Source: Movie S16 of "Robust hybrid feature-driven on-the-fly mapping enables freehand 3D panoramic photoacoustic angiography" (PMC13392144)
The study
The authors build a handheld optical-resolution photoacoustic scanner (532 nm laser, absorbed strongly by haemoglobin, so no label is needed) and software that maps vessels as the probe moves. They test it on phantoms, mice, rats and human lip. A photoacoustic optical-flow method also estimates blood speed and direction by tracking red-cell displacements between successive projection images.

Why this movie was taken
To test the flow measurement in a living, isoflurane-anaesthetised Sprague–Dawley rat with its stomach exposed. The left gastric artery and vein are closed with a haemostatic clamp at about 20 s and released at about 60 s. Left: photoacoustic image of two gastric vessels, V1 and V2, with coloured arrows that appear to mark flow direction; the text below names the stage. Right: flow speed (mm/s, −10 to 10) against time (0–80 s), V1 blue, V2 pink; the sign presumably gives direction. Clock below: 00:00 to 01:20 (min:s). No scale bar is visible in the first and last frames.

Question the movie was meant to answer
How, if at all, do blood flow speed and direction in the two vessels change over the recording?

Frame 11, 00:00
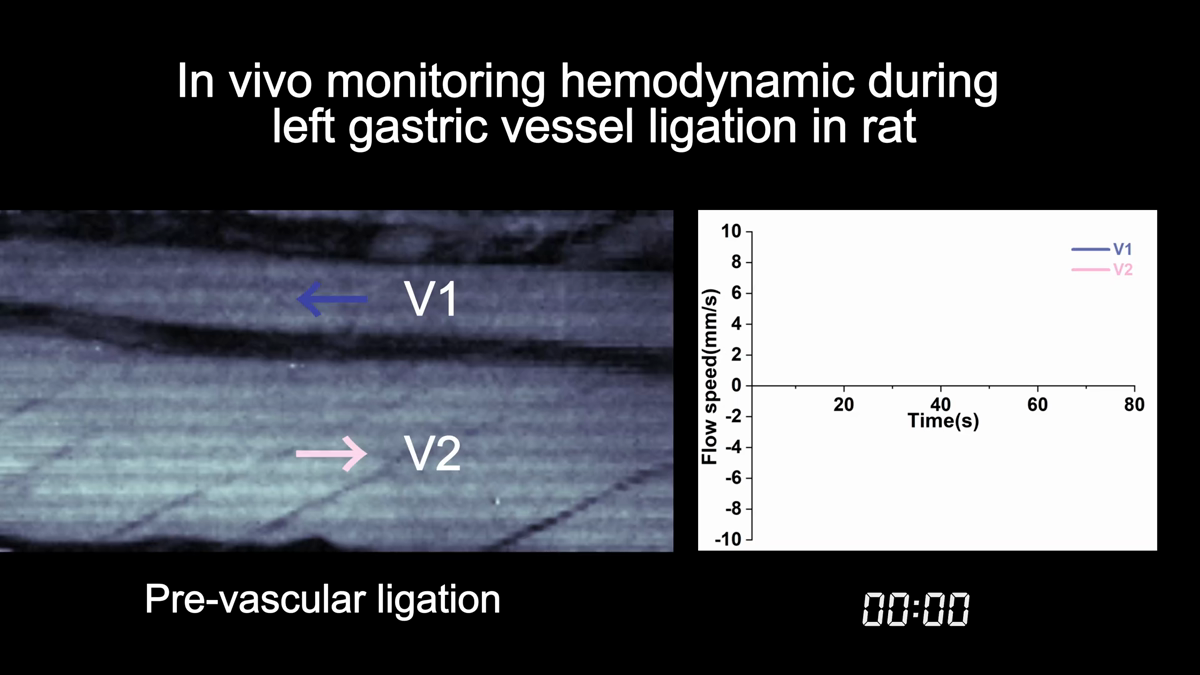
The rat's stomach wall is being perfused through two neighbouring vessels, V1 and V2, still unclamped, as the stage label "Pre-vascular ligation" says. Red cells provide the contrast: their haemoglobin absorbs the 532 nm pulses, so both blood columns stand out from the dark, blood-poor tissue between them. The arrows mark opposite flow directions, as expected if an artery and its companion vein run side by side. The wider V2 is probably the vein and V1 the artery, but the frame does not prove this; at 532 nm oxy- and deoxyhaemoglobin absorb similarly, so brightness is a poor guide to oxygenation.

Normally the left gastric artery brings blood from the coeliac trunk to the lesser curvature, and the left gastric vein drains it to the portal vein. Flow follows the pressure difference along each vessel. Clamping both should remove this inlet and outlet, but the stomach's other arteries and veins interconnect richly, so flow could stop, slow or even reverse through collaterals. Release will test how quickly the original pattern returns.

Both lumens are filled with blood now, but filling alone does not show movement. The speed plot is still empty, so the arrows are the only evidence of baseline flow.

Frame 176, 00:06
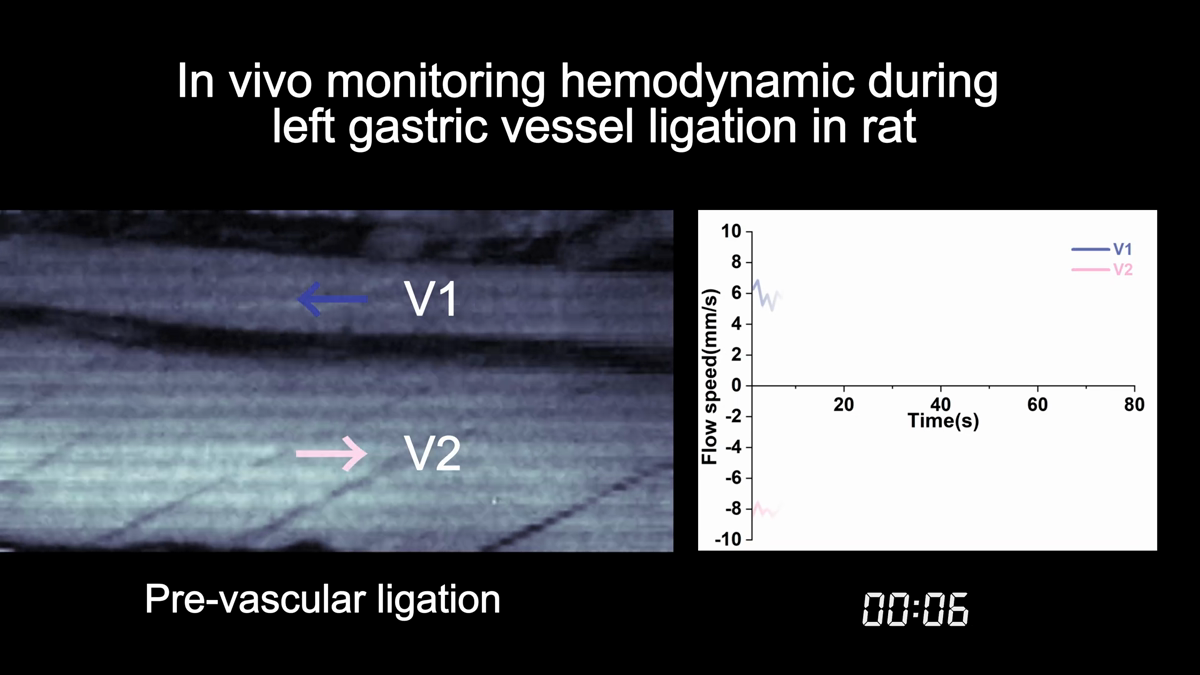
Before clamping, blood runs briskly and in opposite directions through the two gastric vessels. V1 reads about +5 to +7 mm/s and V2 about −8 mm/s, and red-cell patterns inside each lumen move the way its arrow points, confirming the baseline flow that only the arrows suggested before. A small haemoglobin-poor patch also travels along V1 from about 00:01 to 00:04, covering roughly three V1 diameters per second. It is probably a gap in the red-cell column, though its nature is uncertain.

The patch also questions the absolute scale. If it moves at the plotted 6 mm/s, V1 would be about 2 mm wide and V2 over 5 mm, as wide as the left gastric vein in human cirrhosis [PMC3056627] and implausible for a rat. I therefore trust direction and relative speed more than the mm/s values.

Neither trace trends; V1 wavers more than V2. Arterial pulsation could explain this, but points about a second apart cannot resolve a rat's heartbeat of several per second, so breathing or tracking error are equally possible. V2 is both wider and faster, so it probably carries more blood. A vein is usually slower than its paired artery, so this weakens my guess that V2 is the vein, unless it drains a larger territory.

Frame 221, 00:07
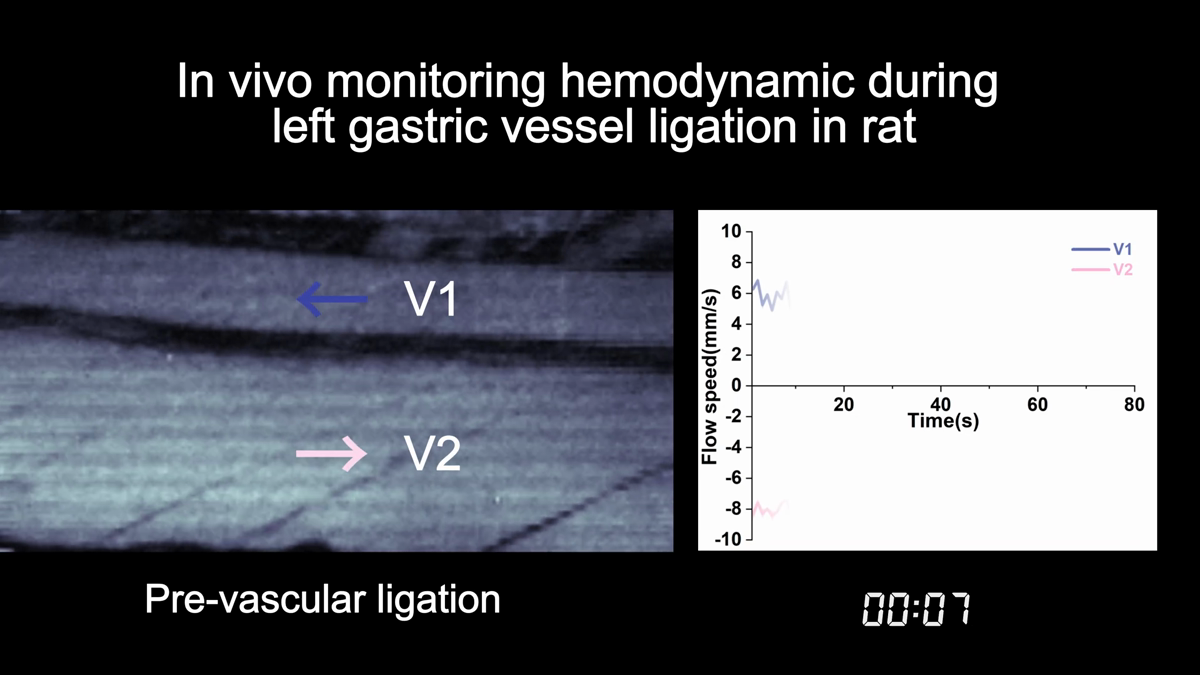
Baseline perfusion holds: blood still runs in opposite directions through V1 and V2, with no change in either vessel's width or blood filling. V1 has climbed back to about +6.5 mm/s and V2 has eased to about −7.5 mm/s, both inside the ranges already seen, so neither vessel is drifting before the clamp.

The two traces rise and dip largely together in sign, so V1 speeds up roughly when V2 slows. A shared rise in driving pressure would probably speed both vessels. A small movement of the stomach relative to the probe, perhaps from breathing, would instead add the same signed offset to both. This makes arterial pulsation a weaker explanation for V1's swings, though so few points cannot settle it.

The oblique dark lines across V2 stay almost in place while its blood moves, so they are probably fixed tissue over the vessel or in its wall, not gaps in the red-cell column. Their stability also argues against sustained drift.

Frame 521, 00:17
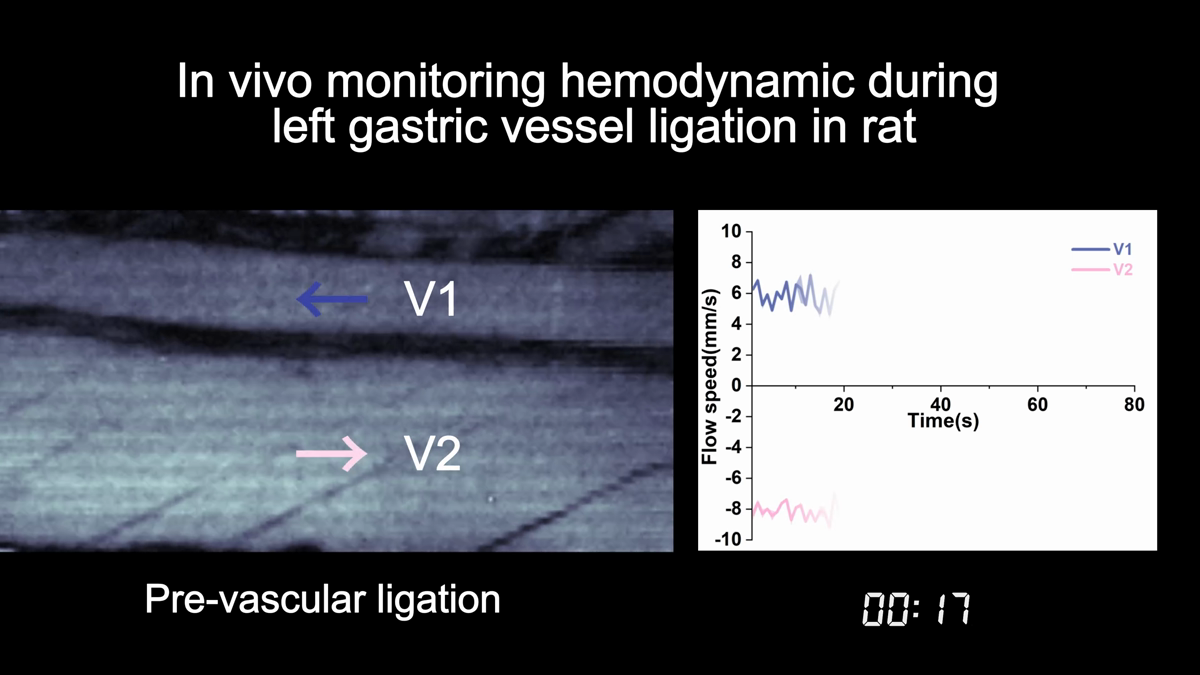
Both gastric vessels are still in their unclamped steady state, so the last seconds before occlusion show no sustained change in perfusion. V1 keeps running at roughly +5 to +7 mm/s and V2 at about −7 to −9 mm/s, in opposite directions and without a trend. Both lumens keep their width and blood filling, so nothing suggests that either vessel is constricting, dilating or emptying.

The swings are a little wider than before. In the newest one, V1 drops below +5 and rebounds while V2 reaches about −9 and then returns toward −7. Both vessels again shift in the same signed direction, which fits small tissue movement, probably from breathing, better than a shared pressure pulse, though tracking noise remains possible.

This baseline sets the bar for the clamp: a change of 1 mm/s or so would be lost in the normal scatter, whereas flow settling near zero or crossing it would be unmistakable.

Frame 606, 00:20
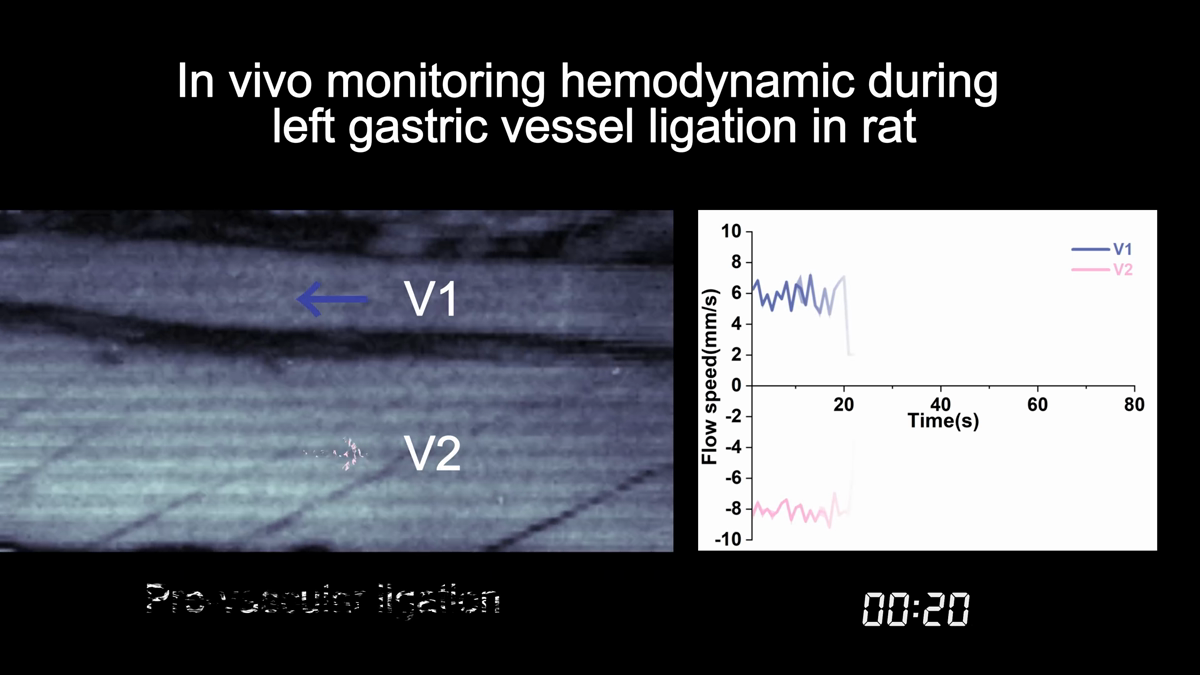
The clamp is now taking effect, and both vessels respond almost together. In V1 the red-cell patterns slow nearly to a standstill just before 00:20, matching the trace's fall from roughly +7 to +2 mm/s, well beyond its baseline scatter. V2's trace still reads about −8 mm/s before its faint newest segment begins to rise, but the vessel itself has already turned: from between 00:19 and 00:20 its red-cell patterns slide against its arrow, and dimmer blood starts to enter from the end it normally drains toward. The plotted lag between V1 and V2 is therefore probably a timing error of the trace, not a sign that the artery fails before the vein.

V2's wall facing V1 also steps outward at this moment and narrows the blood-poor gap between the vessels. Rising pressure behind a blocked outlet would distend a compliant vein in this way, which favours V2 as the vein, although the clamp could also be tugging the tissue.

V1's remaining forward flow is slight. Collateral supply, incomplete closure or recoil of the vessel wall could sustain it. Both lumens stay filled, so blood is stalling and being redirected rather than draining away. The brief bright specks also cross the blood-poor gap, so they are noise, not red cells.

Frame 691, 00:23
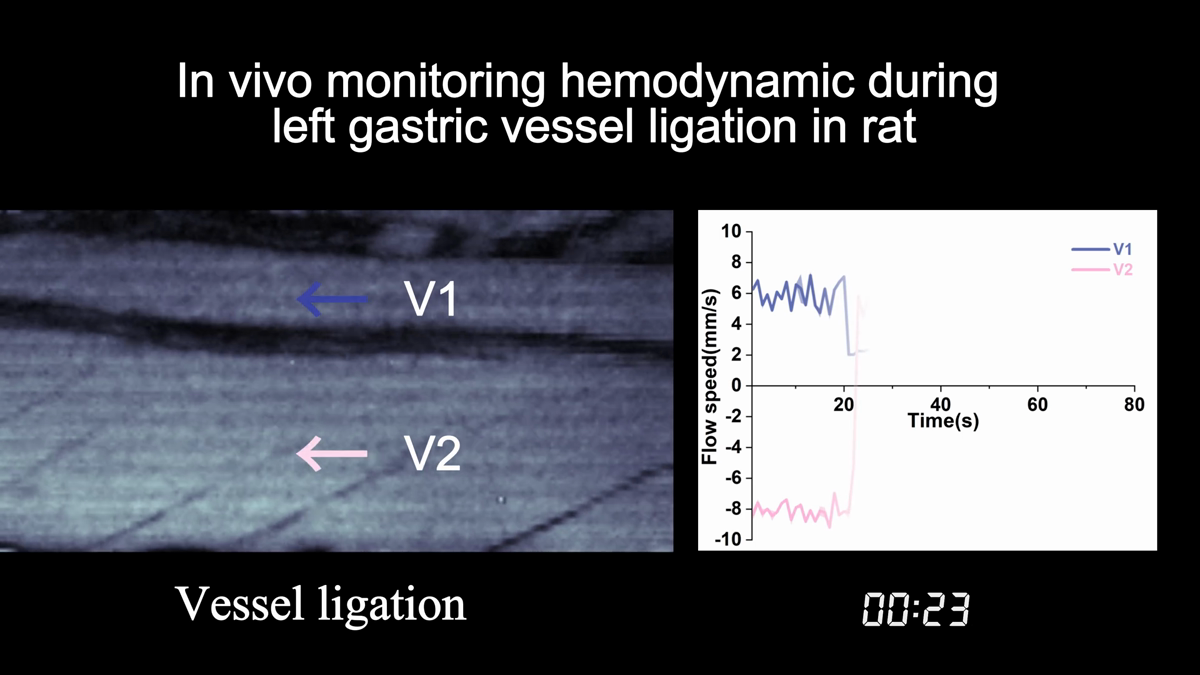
V2's reversal is now established: its trace swings from roughly −8 mm/s through zero to between +5 and +6 mm/s, its arrow points the same way as V1's, and its red-cell patterns drift in that direction throughout. The clamp has probably blocked V2's usual outlet, so the pressure gradient along it has flipped and blood moves toward whichever connected branch has the lower pressure.

The blood itself is being exchanged. Dimmer blood that entered from V2's former outflow end spreads through most of its width within two to three seconds, while a brighter band lingers along the wall far from V1. Fast central blood is replaced before slow blood near a wall, so this fits reversed flow. The dimming could mean a lower haematocrit or a change in red-cell aggregation; oxygenation alone should matter little at 532 nm.

V1 creeps forward again at just over +2 mm/s. Continued flow in both vessels implies open side branches or collaterals, or incomplete closure, though none is visible here. Blood displaced by the closing jaws could also start a reversal, so persistence will be the test. V2's wall far from V1 is moving outward, opposite to the earlier shift of its near wall. Sideways movement of the whole tissue cannot do both, so V2 is probably distending slightly.

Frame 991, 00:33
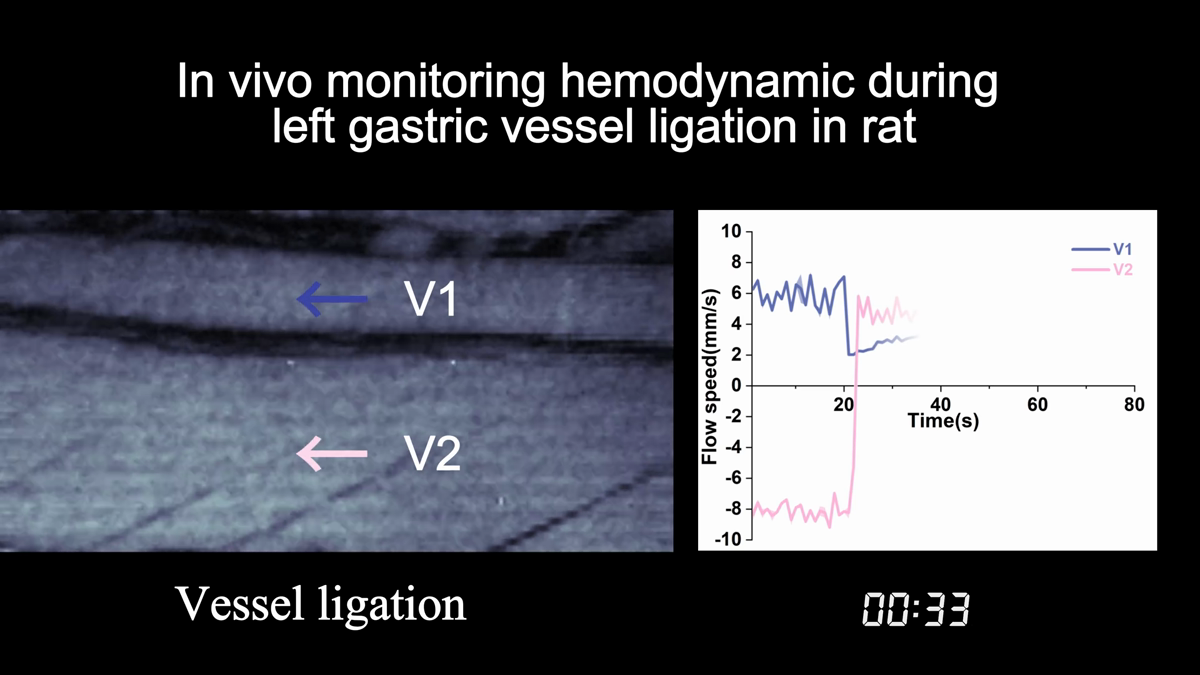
The rerouted circulation has settled into a sustained pattern, with V2 still running backward at about +4 to +6 mm/s some ten seconds after it flipped. Its red-cell patterns stream steadily against their original direction, and blood about 10% dimmer than before clamping now fills most of the lumen. Blood displaced by closing jaws should slow to a stop, so something must be feeding V2 continuously. Connected gastric branches are the likely source. With both vessels flowing the same way, blood must return by routes outside this view.

V2 has also widened a little. Its far wall keeps moving outward until about 00:28 and reaches the edge of the view, leaving the lumen at least 4–7% wider than before the clamp, while V1 stays about the same. A compliant vein behind a blocked outlet would distend like this, so V2 as the vein gains support.

V1 is recovering slowly, from about +2 to just over +3 mm/s, still half its baseline. Collateral inflow may be growing as small vessels relax, or pressures may be redistributing.

V1's swings have nearly vanished while V2's persist, although fixed structures still sway every two to three seconds. Tissue movement alone therefore explains V1's earlier swings poorly; they more likely depended on its faster flow, through pulsatility or speed-dependent tracking error.

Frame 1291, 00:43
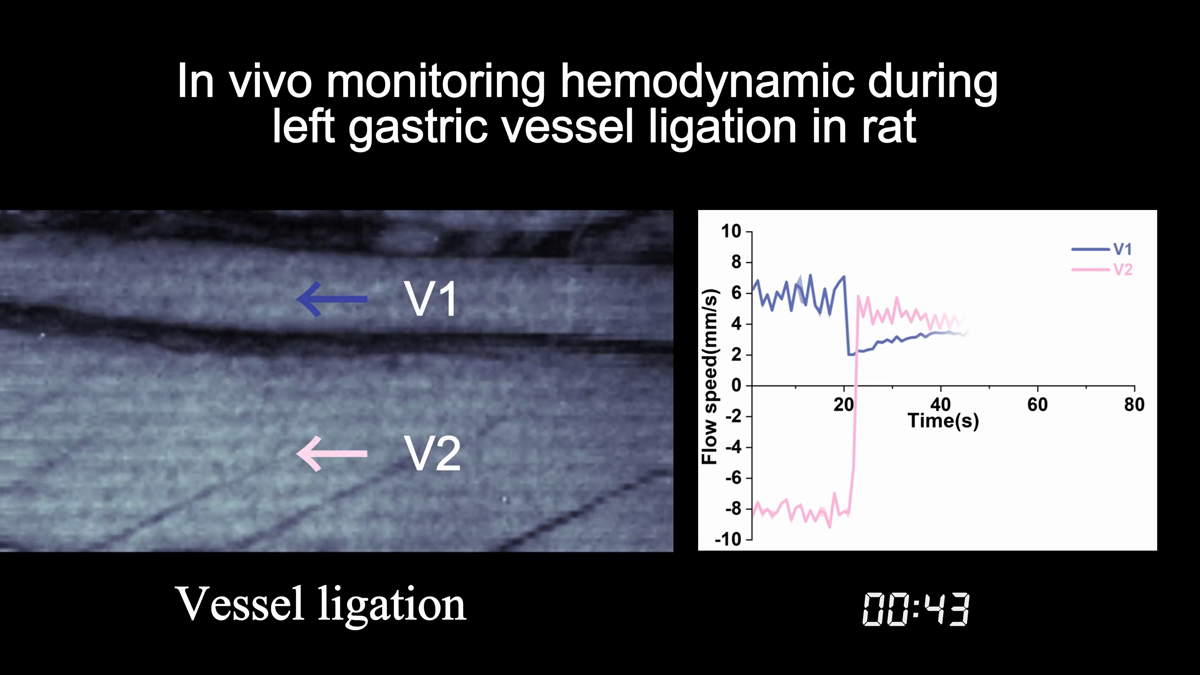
The clamped circulation is moving toward a new balance: V2's reversed flow is easing while V1's forward flow levels off, so the two speeds are converging. V2 sinks from about +5 to roughly +4 mm/s, and V1 creeps from just over +3 to about +3.5 mm/s, flattening near 40 s at a little over half its baseline. Collateral inflow to V1 has probably reached most of what it can supply quickly. V2's driving pressure may be falling as connected branches equalise, but nothing here shows that the two trends are coupled.

V2 has now run backward for about 20 s, which strengthens the case for a continuous feed. Similar speeds do not mean similar supply: V2 remains wider and so probably still carries more blood. Neither lumen visibly widens or empties.

V2 still swings at about +4 mm/s while V1 is smooth near +3.5, so speed alone, which I favoured earlier, is a poor explanation for the swings. Vessel-specific pulsatility or tracking error remains possible.

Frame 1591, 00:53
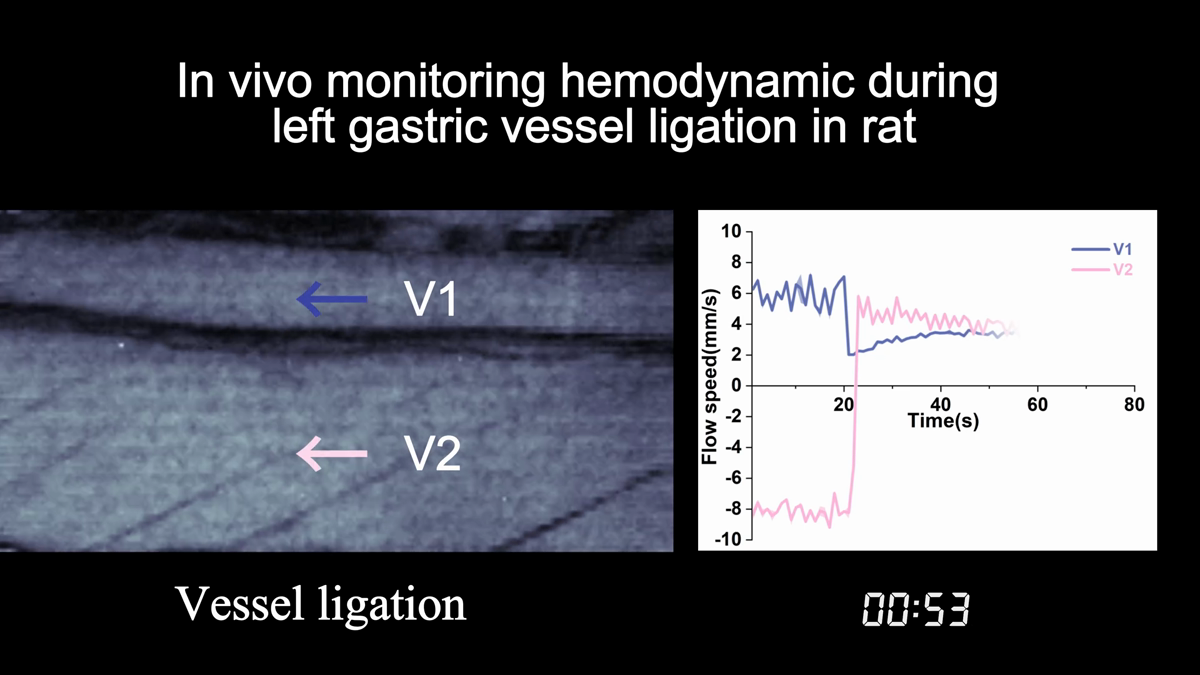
The clamped circulation has nearly reached a steady state, with blood still running the same way through both vessels at almost equal speeds. V1 has stayed near +3.5 mm/s since about 40 s, so whatever raised its flow, probably collateral supply, has added little more. V2's reversed flow eases only slightly further, from around +4 to between +3.5 and +4 mm/s, and its decline is flattening.

V2 has now flowed backward for about 30 s without stopping, so its rerouted path looks stable. A distended vein emptying its stored blood should keep slowing toward zero, so levelling off favours a continuous feed through connected branches. Neither lumen visibly narrows or empties.

V2's swings have shrunk as it slowed, while V1 now shows small ripples at unchanged speed. Speed may therefore contribute to V2's swings, but it cannot explain both vessels. Neither flow shows any return toward its pre-clamp pattern, which leaves release as the next test.

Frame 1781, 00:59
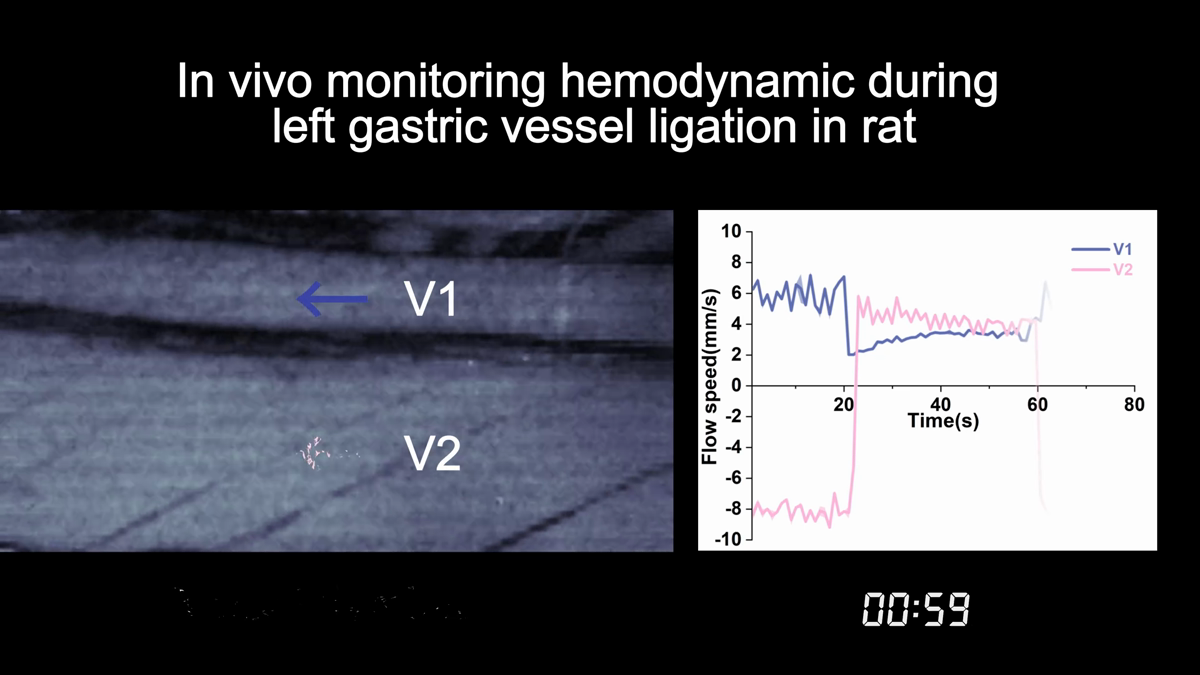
Release is under way, and both vessels pass through a disturbed transition before any restored pattern appears. V2's backward-streaming red-cell patterns slow from about 00:57 and break up near 00:58, when its wall facing V1 starts to fall back. V1 stops moving forward at about the same time, and by 00:59 its blood begins to slip against its arrow.

The trace tells a simpler story. V1 holds near +3.5 mm/s with a brief dip to about +3, then rises through about +4.3 to roughly +6.5 mm/s; V2 stays near +4 mm/s until about 60 s, then plunges through zero to about −8 mm/s. These faint segments run ahead of the clock and miss V1's stall. They indicate a return toward pre-clamp flow, but the vessels have not yet shown it.

Both flows losing their clamped pattern within about a second points to a passive hydraulic switch, because a change in vessel tone would probably take longer. A pinched segment refilling as the jaws open could briefly draw V1's blood backward, but the clamp lies outside this view. V2's wall falling back fits pressure being let out of a distended vein. The close timing also ties V2's reversal to the clamp rather than to drift. Reactive hyperaemia (extra flow after ischaemia) cannot be judged yet.

